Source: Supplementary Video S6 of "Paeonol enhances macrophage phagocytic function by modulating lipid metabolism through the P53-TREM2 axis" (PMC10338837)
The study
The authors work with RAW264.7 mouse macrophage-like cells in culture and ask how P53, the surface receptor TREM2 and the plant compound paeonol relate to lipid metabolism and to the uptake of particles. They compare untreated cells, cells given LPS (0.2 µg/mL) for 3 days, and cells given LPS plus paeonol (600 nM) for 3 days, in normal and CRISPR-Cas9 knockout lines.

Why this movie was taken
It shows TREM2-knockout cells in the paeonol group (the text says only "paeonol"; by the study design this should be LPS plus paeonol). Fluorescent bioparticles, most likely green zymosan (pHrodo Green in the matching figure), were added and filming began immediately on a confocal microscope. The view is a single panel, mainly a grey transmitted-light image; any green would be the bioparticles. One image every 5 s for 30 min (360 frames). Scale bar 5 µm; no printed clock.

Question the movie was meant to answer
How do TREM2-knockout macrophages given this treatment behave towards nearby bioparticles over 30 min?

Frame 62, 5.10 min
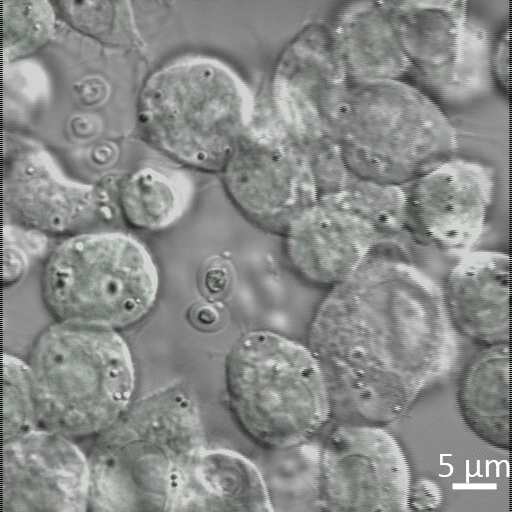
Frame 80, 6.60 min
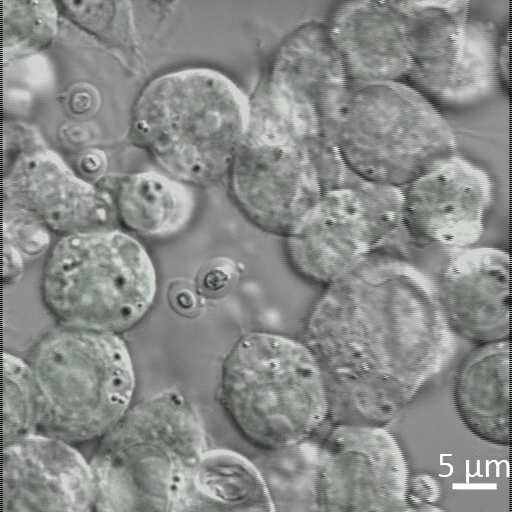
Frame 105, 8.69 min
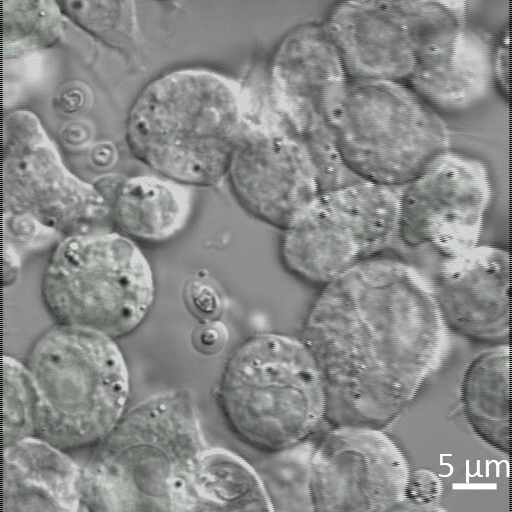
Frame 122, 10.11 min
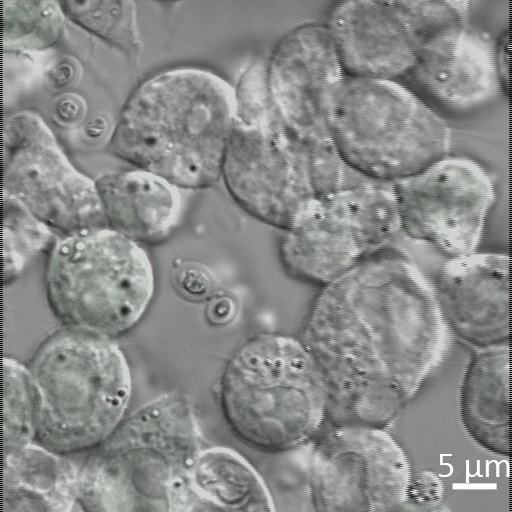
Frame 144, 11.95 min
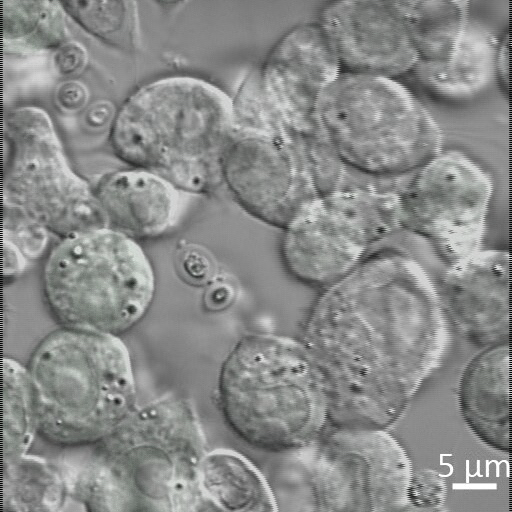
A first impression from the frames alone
The trio keeps its chain geometry after one member becomes the ring: one link of a chain may have been engulfed, leaving an open phagosome. Seen: from about 5 to 18.6 min the three bodies keep the same order and bent-line arrangement, with neighbours about 4 µm apart by eye. At 28.7–30 min the ring inside the cell, a blurred body just outside and a sharper body beyond it form a similar bent line with similar spacing. Inference: the ring is the lowest trio member and may still be joined to the two outside, as the linked pair is joined. A chain crossing the membrane would stop the cup from sealing. That could explain why the ring never fluoresces above the cytoplasm, without any TREM2 or paeonol effect on acidification. Established: a compartment open to the medium cannot hold an acid pH. Caveat: all three blur at about 21–24 min, so identity is not tracked without a break.

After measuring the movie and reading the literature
Macrophage swallows end particle of loosely joined trio
In one event, a macrophage swallowed the end member of three yeast-wall particles that had stayed evenly spaced for about 16 minutes and left the other two outside; whether the pocket stayed open was not tested, and a lack of glow so soon after uptake does not show it.

The key test, whether the pocket can be reached from outside, cannot be run on these images. What follows is one event in one cell.

Three zymosan bodies lie in a gap beside a large rounded macrophage. The first reader proposed that they form a chain, that the lowest became the ring inside the cell, and that the chain kept the pocket open and dark.

Part of the observation holds. From frame 56 to 252 neighbours stay 3.9-4.2 µm apart (SD 0.06-0.19) while the group moves several micrometres. Their vertical moves correlate at 0.87-0.97 over a minute, their horizontal moves only at 0.19-0.53. The lowest body can be followed, out of focus, into a cup and then the ring at frame 312.

The geometry is not kept. The bend at the middle body opens from about 126 degrees to nearly straight, and is 151 at frame 360. At frames 322-325 the end bodies are 8.8-9.2 µm apart, beyond the 8.4 µm that the longest earlier links span, and the gap next to the ring is about 4.8 µm before it narrows. After uptake the outer body moves twice as much as the ring and follows it weakly (0.47 and 0.31). The middle body is blurred then, so tilt or focus may contribute. A loose contact that stretched, or parted, fits at least as well as a fixed link. I see no channel, but one optical plane cannot settle sealing.

Darkness is not evidence of openness. The ring lasts about 4 minutes, was slightly above its surroundings at first (0.94 against 0.77) and then below, and the same body was almost without green while free. Of five rings measured in three other movies, two were dark at every sampled frame (one in untreated wild-type cells), one was mixed and two became or were bright. So brightening varies, and dark rings occur without treatment. This says nothing on TREM2 or paeonol; the paper's end-point images show green particles in the knockout Pae+LPS group.

The passages I read do not discuss this event; they say only that activity was further reduced in Video S6. The nearest work is established: hyphae in unsealed, non-acid pockets, and coupled beads taken in stepwise or pulled apart. What remains is a single end-first uptake from a loose zymosan trio, its cause and sealing untested.

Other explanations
1. Chain still joined through an unsealed neck (the reader's idea). For: B is 3.1-3.6 µm from C and by the cell at the end; AC returns to 7.3-7.6 µm. Against: BC stretch to 4.77 µm, weak A/C coupling after uptake (0.47, 0.31), no visible neck. About 20%; not excluded.

2. The cell pulled C off, or membrane came between B and C. For: extra separation just after the ring formed; weak coupling afterwards; pulling apart of coupled beads is published. Against: no lasting separation. About 45%.

3. Unlinked bodies confined in one gap. For: the angle at B changes freely; A/C x-correlation only 0.19; Video5 bodies pair up and stay near each other (by eye). Against: spacing SD 0.06-0.19 µm during moves of several µm. About 35% (can overlap with 2).

4. Tilt or defocus. B after frame 253 is a blurred spot, so angles and BC there are weak; AC at 322-325 is sturdier but not immune.

5. TREM2 loss or paeonol blocking acidification. Not tested; Video1 (untreated wild type) also has one ring dark at 7 of 7 sampled frames.

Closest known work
Nearest for the open pocket, opened: PMC5897098 (Maxson 2018). RAW macrophages partly engulf Candida hyphae in unsealed phagosomes that do not concentrate an acid dye and lose protons and small dextran; it cites the same for filamentous Legionella. Same: a target crossing the membrane gives an open, non-acid pocket. Differs: hyphae, actin cuff, direct leak tests; none of these here.

Nearest for joined particles, opened: PMC11596049. Macrophages take in coupled beads stepwise, or pull a pair apart and take one when the uncoated one is held. Same: stepwise uptake or separation. Differs: antibody-coated beads on a micropipette.

Search summaries only: PMC3430864, partial engulfment of hyphal Candida; PMC4502309, zymosan uptake in RAW264 cells.

Left as new: one unquantified case with a loose zymosan trio.

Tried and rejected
Another particle as source of the ring: rejected, C is seen in every frame viewed into the cup. Rigid trio: rejected (angle and AC). Splices: none. Ring darkness as a sign of openness: rejected as evidence, not disproved. Bottom-cell body in the same movie as a dark control: not used, its large textured contents are not clearly zymosan. Lower pair and Video5 bodies as linked/unlinked controls: read by eye only, so no numerical null exists for chance co-movement. Video2 and Video4: no ring measured; Video2 frame 215 is almost black.

